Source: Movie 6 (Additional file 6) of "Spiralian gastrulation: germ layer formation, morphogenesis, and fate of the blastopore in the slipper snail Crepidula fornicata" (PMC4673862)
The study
The authors use lineage tracers and live imaging to follow cells around the blastopore (the site where inner tissues are internalised) during gastrulation in embryos of the marine snail Crepidula fornicata, and ask which tissues those cells form.

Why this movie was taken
It is one of several movies following cell behaviour near the blastopore in a live, otherwise unmanipulated embryo. The fertilised egg was injected with mRNAs for utrophin-GFP (green; binds F-actin and marks cell outlines) and histone H2B-RFP (shown yellow; marks nuclei and chromosomes). A single embryo is seen in ventral view, in one panel, with no labels or clock in the frames supplied. The file has 155 frames. The interval for this movie is not given; the paper's time-lapses generally used 5-10 min intervals over 4-48 h at unspecified temperature. No scale bar is visible.

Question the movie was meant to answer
How do the cells on the ventral side, especially those near the blastopore, behave during gastrulation, in their divisions, shapes and positions?

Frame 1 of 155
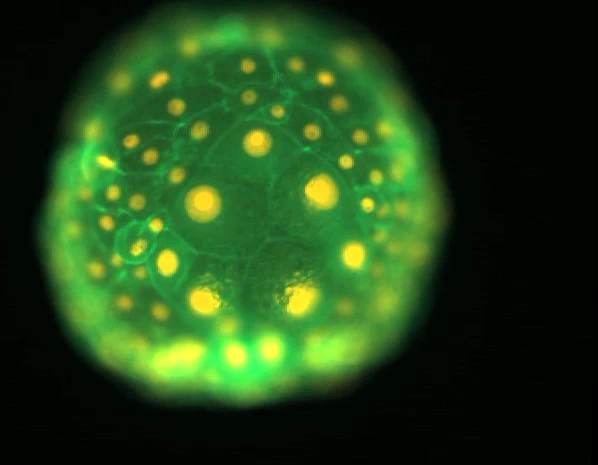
Gastrulation is under way in this embryo, with the yolky vegetal cells still widely exposed. In *Crepidula*, as in other spiralians, cleavage produces small animal micromeres and large vegetal macromeres. The micromere progeny spread over the yolky cells by epiboly, and their leading edge forms the lip of the blastopore. Known fate maps place ectoderm and some mesoderm in the first three micromere quartets, endoderm in the macromeres and most fourth-quartet cells, and both mesoderm and endoderm in the 4d lineage.

Here the large central cells, with big H2B-RFP nuclei and thin utrophin-lined contacts, are probably macromeres and fourth-quartet derivatives. Many smaller cells with small nuclei form an arc around them, so the uncovered area inside this arc is still broad. The bright pair of nuclei at one edge may mark the posterior, 4d-derived region, but this frame cannot establish lineage.

Most nuclei are rounded and in interphase. Division is local and asynchronous: one lateral micromere has bar-like condensed chromatin, consistent with metaphase, while a nearby cell with a rounded actin cortex and clumped chromatin is probably entering mitosis.

The movie can test how division, shape change and movement each contribute to narrowing the blastopore.

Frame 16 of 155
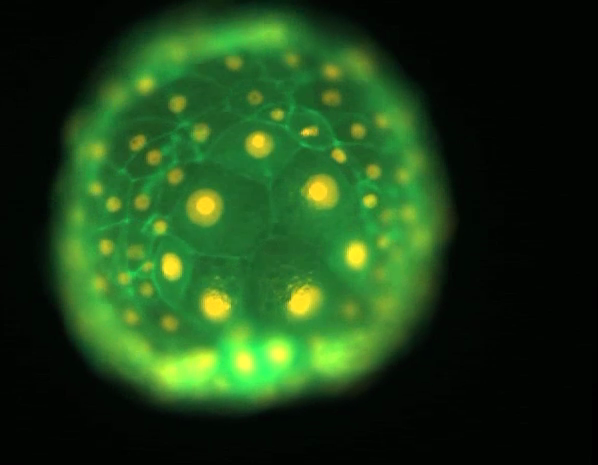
Micromere descendants are dividing around the blastopore lip while the yolky cells stay in interphase, so the rim gains cells before it has clearly advanced. The lateral cell in metaphase separated its chromatin into two sets within about two frames, and the daughters soon merged into the sheet.

The rounded cell did enter mitosis, as suspected, and its division was unequal. It left a large daughter with a broad, pale nucleus and a small one with a compact nucleus beside the large lateral cell. Utrophin brightened between them, consistent with actin at the new contact, and the large daughter then lost its round cortex. An off-centre spindle probably produced this asymmetry, though the daughters' fates are unknown.

On the opposite side of the arc, another lip cell now has condensed chromatin within a rounded outline, so mitoses remain staggered. Convergence is only local so far: the two large nuclei nearest the bright, probably posterior group come about a tenth closer, mainly because one of them moves inward, while the central and lateral pairs close by no more than a few percent. Most of the remaining small displacement is shared and is probably whole-embryo drift.

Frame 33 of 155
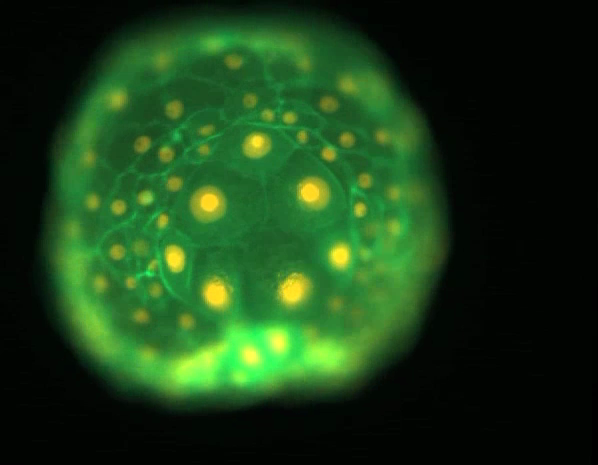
The blastopore lip is beginning to close in on the yolky cells while it keeps adding cells. The lip cell with condensed chromatin went through metaphase and split along an axis roughly perpendicular to the lip, leaving one daughter at the edge and one behind it. A cell at a nearly mirror-image position, across the large cell opposite the bright pair, followed about five frames later with a similar orientation, which suggests matched bilateral lineages.

As these daughters returned to interphase, utrophin-GFP resolved into a smoother, more continuous arc along the lip, probably because cell edges aligned under tension. A contractile actin cable is possible, but utrophin shows F-actin, not myosin or force.

The large interphase nuclei have drawn together by roughly a tenth across the group, and lip nuclei on one flank have moved inward. The embryo's outline has not shrunk to match, so this looks like early convergence, although slight tilting could contribute.

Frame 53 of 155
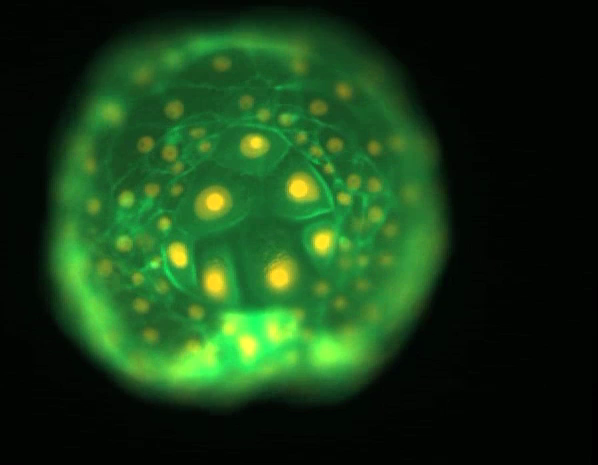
The blastopore is now narrowing clearly, with the large yolky cells drawing together as the surrounding sheet moves inward. Their nuclei stay in interphase, and the two central ones are about a sixth closer together. The nuclei converge from both flanks, which a simple tilt would not explain, supporting the earlier reading. Closure is uneven: one lateral lip advances more than the other, the bright, probably posterior cells move forward, and the opposite lip hardly shifts. More small nuclei come into view behind the advancing sides, consistent with epiboly, although some tilting could contribute.

The large cell beside the faster flank first acquires a rounded, utrophin-rich edge, then becomes angular. Actin-based contraction or squeezing by its neighbours could reshape it this way.

Two more lip cells divide at nearly mirror-image positions, about three frames apart, repeating the staggered bilateral pattern. Their axes differ, however. The first splits mainly across the rim, and the utrophin-rich arc then runs between its daughters; the second splits mainly along the rim, so both daughters stay at the edge beside the angular cell. Matched timing therefore does not guarantee matched orientation, and only the second division adds directly to rim length.

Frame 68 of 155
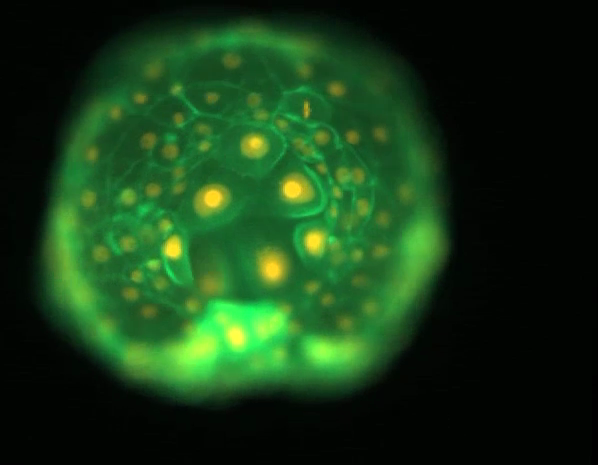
One of the two large yolky cells nearest the bright, probably posterior group is probably entering mitosis. Its nucleus contracts and rounds from about frame 63, then collapses between frames 66 and 67 into a dim patch while a weak H2B-RFP haze spreads through the cell; its neighbour's nucleus stays sharp and equally bright. Such an abrupt, local change fits nuclear envelope breakdown releasing soluble H2B better than gradual sinking, although no chromosomes are resolved and the cell may also be moving deeper as the posterior edge advances.

Closure continues more slowly. The central nuclei approach by only several percent, while the posterior edge and faster flank advance. The large cell there loses its corner and rounds again, so its angular shape was temporary, perhaps reflecting changing tension or neighbour pressure. A lip cell beside it divides around frame 60.

Behind the opposite lip, a micromere divides along the rim, leaving a straight, utrophin-rich contact between its daughters. Its near-mirror counterpart rounds and reaches metaphase about seven frames later, with a plate predicting a similar axis. Bilateral, staggered division therefore extends behind the lip, where it could widen the sheet along the rim.

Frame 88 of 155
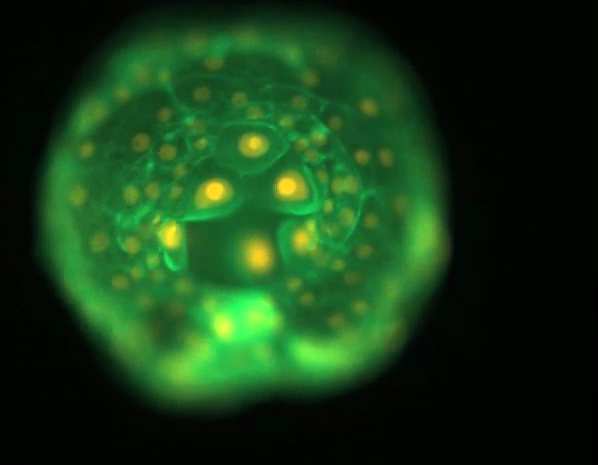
The posterior yolky cell that lost its nuclear outline is probably dividing as the lip advances over its neighbours. Its H2B-RFP gathers into a compact spot around frame 70, breaks into several patches by 73–77, and shows two unequal bar-like clumps side by side at 79–80 before it is lost from view by 82. Clumped chromatin in a pale cell fits mitosis, and in another embryo of this study with labelled microtubules the corresponding yolky cell builds asters and a spindle as its nucleus collapses. The plate and daughters are not resolved here, so the outcome is uncertain; the cell also leaves a darker recess, so it probably lies deeper. The central cell bordering it gains a smooth, utrophin-rich margin, suggesting reinforced cortical actin or a newly exposed edge.

The lateral large cells are being overlapped: small lip nuclei reach and partly cover both large nuclei, and one of these dims. This favours epiboly over inward sinking alone. The two central nuclei draw about a tenth closer and the posterior edge moves forward, although a tilt near the end blurs that side.

The micromere in metaphase behind the opposite lip divides along the rim within a few frames, as its plate predicted, completing the staggered bilateral pair.

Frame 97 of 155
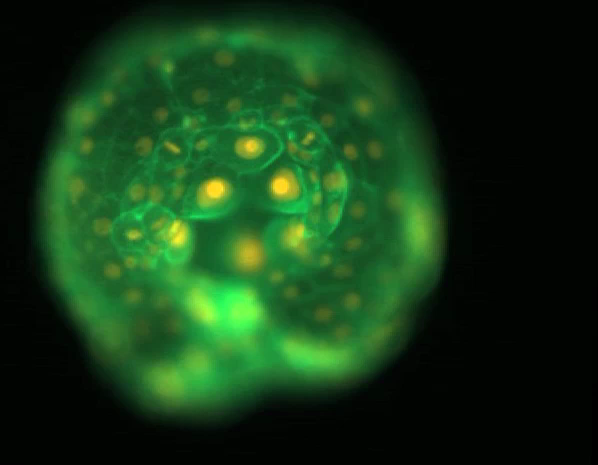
A burst of mitosis is now sweeping the small cells around the lip, while the large yolky cells stay in interphase. Over the last few frames, chromatin condenses in at least three or four lip cells, and utrophin-GFP outlines several as rounded cells, consistent with the cortical actin stiffening that accompanies mitotic rounding elsewhere; a small focus change may sharpen these outlines. Two metaphase plates flank the central cell farthest from the posterior group, one appearing about two frames before the other. Both plates point roughly toward the blastopore, predicting division along the rim, as in the earlier bilateral pairs. Two neighbours on one lateral flank also enter mitosis, so clustered timing now joins the staggered pattern.

Closure continues: the central pair and the lateral large nuclei each come about a tenth closer, from both flanks. The remaining posterior large nucleus dims and blurs, so its cell may also be sinking, although the posterior side is shifting and slightly tilting.

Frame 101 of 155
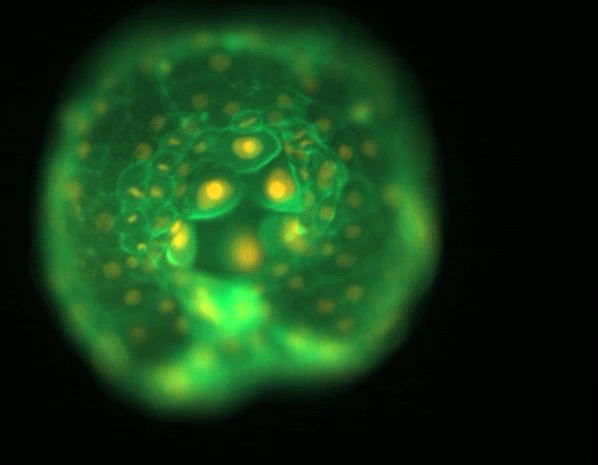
The mitotic burst around the lip moves from metaphase into division, with the staggered bilateral order intact. Of the two plates flanking the central cell farthest from the posterior group, the earlier separates its chromatin by frame 99 and its mirror counterpart by about frame 101. The first pair of daughters lies along the rim, as predicted. The lateral-flank cell holds metaphase until frame 99, then splits within one frame, also along the rim, and utrophin-GFP outlines two smaller rounded daughters. Its neighbour still has condensed chromatin, and another cell farther along the flank reaches metaphase.

One lip cell beside that central cell now has a plate lying roughly parallel to the rim, predicting a division across it, so orientation is probably not uniform.

The yolky cells stay in interphase and their nuclei converge only by a few percent, so this rapid cell addition is not matched by an equal jump in closure. The posterior nucleus is blurred but fades no further, leaving its sinking unconfirmed. Utrophin brightens at one lateral large cell's edge, probably reflecting local cortical actin.

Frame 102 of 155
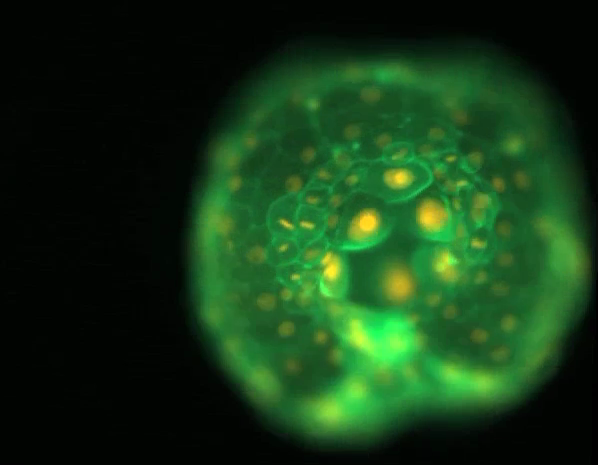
The mitotic wave keeps moving through the lip cells, and the flank opposite the earlier cluster is now joining it. The embryo jumps as a whole with almost unchanged internal spacing, so this was repositioning, not tissue movement.

On the first flank, the neighbour that had clumped chromatin now has a compact plate, beside another cell still in metaphase. Across the blastopore, a lip cell whose nucleus looked rounded one frame earlier has also formed a plate inside a rounded utrophin-GFP outline. Its plate points roughly toward the blastopore, predicting division along the rim. Near the far central cell, the later-dividing counterpart's chromatin sets are now much farther apart along the rim, probably through spindle elongation.

The lip cell with its plate parallel to the rim has not clearly separated, so division across the rim is unconfirmed. The yolky cells show no condensed chromosomes or measurable convergence. One central nucleus loses its sharp core, but slight defocus could explain this.

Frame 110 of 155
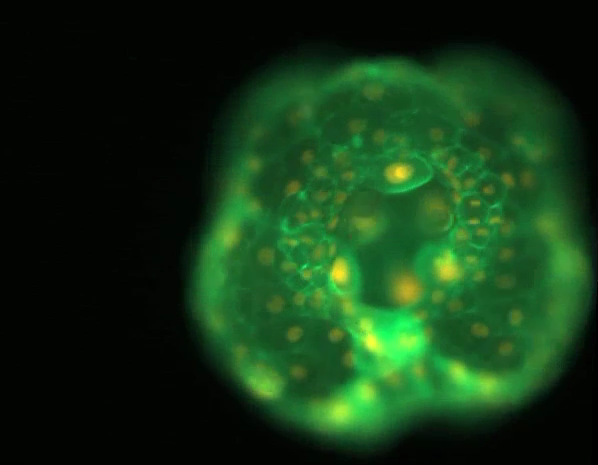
The two central yolky cells probably enter mitosis about two frames apart, while the burst around the lip runs into division. One central nucleus broadens at frames 102–103 and at 104 collapses within a single frame to an off-centre patch in a pale cell; its partner does the same at 106. In each, a weak H2B-RFP haze spreads through the cell while the other large nuclei stay bright, which fits nuclear envelope breakdown better than a focus change or gradual sinking. In another embryo of this study with labelled microtubules, a central yolky cell forms a large spindle as its nucleus collapses. Both cells here also lose their utrophin-rich margins, so they may round up or move deeper too; no plate or paired daughters are resolved.

The lip cell with its plate parallel to the rim splits across it at 103–104, confirming that orientation is not uniform. On the first flank, neighbouring plates split one after the other at 104 and 105, one along the rim and one obliquely. The opposite flank follows about two frames later, mainly along the rim. Small interphase-like nuclei and utrophin-rich contacts now fill the first flank. The lateral large nuclei are only about 4% closer, so closure again lags cell addition.

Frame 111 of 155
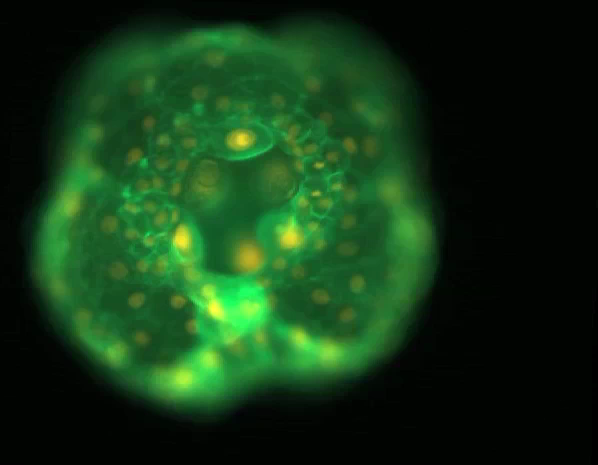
The mitotic burst continues on one flank of the lip, where a dividing cell moves through late anaphase. Two narrow bars of condensed chromatin that were already apart separate by roughly half again in this single frame, along the rim. Spindle elongation probably drives this, because the surrounding nuclei keep their spacing. A neighbouring lip nucleus remains compact, so division there is still staggered. Across the blastopore, two bar-like nuclei look rounder, consistent with chromatin decondensing as those cells return toward interphase within a utrophin-rich mesh.

The two central yolky cells remain pale. In one, the flattened H2B-RFP patch gives way to a faint rounded outline, possibly a nucleus beginning to re-form; the other still has only a diffuse haze. Neither shows a clear plate or paired daughters, so mitosis remains the better reading but its outcome is not seen. The lateral large nuclei stay bright and about the same distance apart, so closure makes no measurable progress. The whole-embryo jump is repositioning, not tissue movement.

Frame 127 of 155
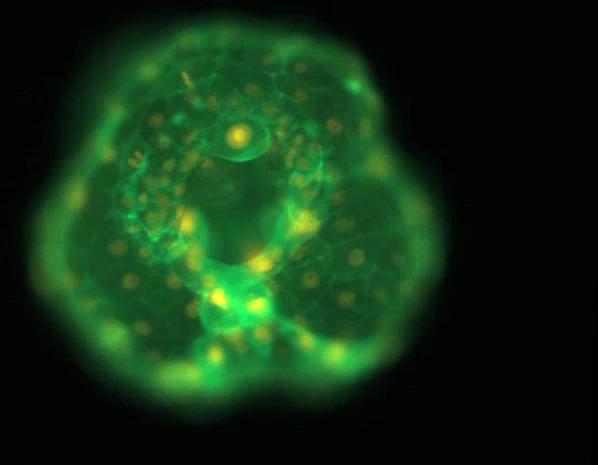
The blastopore is closing faster from its posterior side than across its width, and one central yolky cell rebuilds a nucleus. A sharp, rounded H2B-RFP body, about two-thirds the area of its former nucleus, appears there by frame 113 with a few tiny H2B-positive bodies beside it. This fits nuclear reassembly after mitosis with some chromatin left out, though no sister nucleus is visible. The body dims from about 117 and is lost at 122 while nearby nuclei stay visible, so it probably moves deeper. Its partner regains no clear nucleus, and its exposed surface shrinks beside one lateral lip, leaving a darker recess by 127; that cell is probably being internalised.

The posterior lip advances and shortens the opening by roughly 15%, while the gap between the lateral large cells narrows less. Small lip nuclei slide partly over the posterior yolky nucleus from about 120, but its blurred halo persists on the recess side, so it is deep and only partly overlapped rather than lost. Lip and posterior cells now form a continuous band.

The mitotic burst has thinned to scattered divisions: on one flank plates split at about 123 and again at 127, while a micromere farther out remains in metaphase. The more indented embryo outline may partly reflect tilt.

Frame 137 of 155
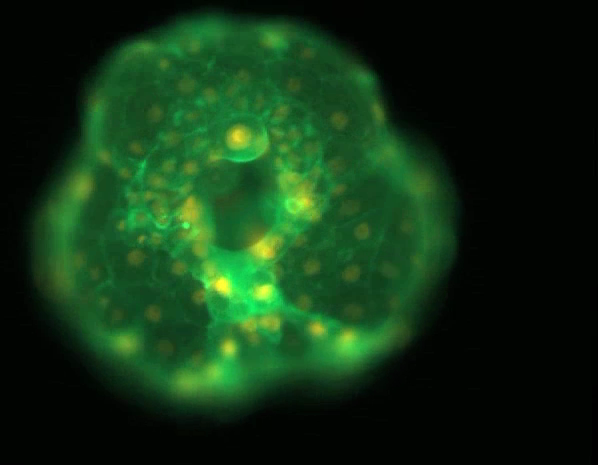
The blastopore keeps closing, with its posterior lip still advancing while yolky cells narrow the gap from the sides. The lip there and the bright posterior cells move toward the far central yolky cell, which hardly moves, shortening the opening by roughly 15%. The lateral lip nuclei converge only slightly, but the utrophin-bright lobes of the lateral yolky cells bulge inward, so the gap between them narrows by about a fifth. Ectodermal nuclei on both flanks shift forward too, which fits sheet movement, although their larger shift suggests some tilting.

The far central cell stays in interphase as its exposed surface narrows and its utrophin-GFP crescent thickens, probably through cortical actin reinforcement as lip cells crowd over it. Of the two pale central cells, one is no longer visible at the surface and a dark recess lies in its place, which supports internalisation; the other contracts to a smaller rounded profile beside the recess without a clear nucleus.

Another local cluster of lip cells divides: several around the far central cell carry bar-like chromatin at frames 129–130. The outer micromere holds metaphase through 132 and splits at about 133. Rounded utrophin outlines also sharpen on one lateral lip, perhaps mitotic rounding or squeezing; no plate distinguishes them.

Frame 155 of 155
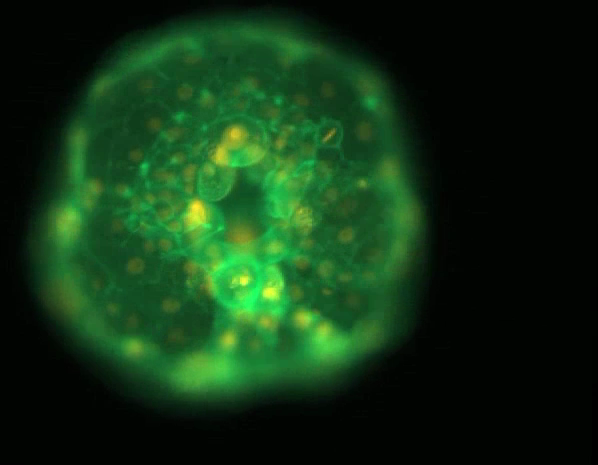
The blastopore now closes mainly across its width: the gap between the lateral walls narrows by about a quarter, far more than the embryo outline, while its length shortens by only about a tenth. Utrophin-rich cells bulge in from one flank, and on the other the pale central cell gains a complete rounded outline with only faint H2B-RFP specks. A second bright nucleus appears beside that of the far central cell, probably a neighbour crowding in.

One of the bright posterior cells enters mitosis. It rounds up inside a thick utrophin-GFP ring by about frame 146, and its chromatin turns ragged by 149 and is still clumped at 155, without clear daughters. Its partner rounds and its chromatin roughens at the end, suggesting another staggered bilateral pair; a 4d origin is probable, not shown. A lateral yolky nucleus may also be breaking down: it dims abruptly at 148, returns as a ragged, very bright mass at 150, then fades. This fits envelope breakdown followed by condensation, but overlapping lip nuclei obscure it.

Smaller micromeres divide independently: one outer cell near the posterior group splits by 154, and another holds metaphase from 152.

The posterior yolky nucleus persists as a blurred halo deep in the recess near the posterior lip. The opening is still not closed when the movie ends.

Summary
The micromere-derived sheet spreads over the large yolky cells and narrows the blastopore, while its cells keep dividing. At the paper's usual 5–10 min intervals, the movie would span roughly 13–26 h.

At frame 1 the yolky cells are broadly exposed. Convergence appears by frame 33, starting with the posterior pair, and is clear by 53. By 101 the two central yolky nuclei are nearly half as far apart as at the start, although the embryo keeps its width. Lip cells overlap the lateral yolky cells by 88, supporting epiboly; sinking of yolky cells probably contributes.

Three yolky nuclei collapse abruptly, one posterior (66–67) and the two central ones (104 and 106). This is probably envelope breakdown at mitosis; one central cell later rebuilds a nucleus (113), and the other leaves the surface by about 130. Lip divisions are scattered at first, then cluster at about frames 93–111 and again near 129–130.

The probably posterior lip advances fastest at 111–137. Later closure is mainly across the width, and bright posterior cells enter mitosis. A narrow recess remains at 155.

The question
The movie answers partly. Small lip cells divide repeatedly, often as staggered mirror-image pairs. Most divisions run along the rim (42, 63–70, 99–107), but several run across it (20, 25, 39, 103). Dividing cells round up, and large cells at the opening change shape and gain utrophin-rich margins (53, 101, 137). Lip cells converge, overlap yolky cells and advance unevenly (33–137). Rapid cell addition at 101–110 brought no equal jump in closure, so division probably does not drive closure alone.

Lineage, depth and force are not resolved. Tilt, focus changes and the unknown interval limit measurement, and final closure is not seen.

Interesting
1. Mirror-image lip cells divide two to seven frames apart (20–25, 39–42, 63–70, 99–101). This could reflect a left-right timing difference between matched lineages; slight left-right asynchrony is also reported for the birth of 4d teloblast daughters (PMC3724503). I am fairly confident of the stagger in this embryo, but no one side leads consistently: the leading flank changes between pairs. Lineage-tracked movies of many embryos would show whether it is regular.

2. Both central yolky nuclei collapse within two frames of each other (104, 106), during the lip burst, as one posterior nucleus did at 66–67. Each leaves a patch and a haze of H2B-RFP, and spindles form in corresponding yolky cells in the study's microtubule movie, so mitosis is likely. Plates and paired daughters are not resolved here, and the cells may also sink. Confocal stacks with nuclear-envelope and microtubule markers would show whether division precedes or accompanies internalisation.

3. Yolky cells build thick utrophin-rich margins beside the opening (53, 101, 137), perhaps a contractile cortex that helps them narrow or internalise. The two central cells lose these margins as their nuclei collapse (104–110). Enrichment is clear; contraction is a guess, and crowding or exposed edges could also explain it. Imaging active myosin, cutting these margins with a laser and locally inhibiting myosin would test it.

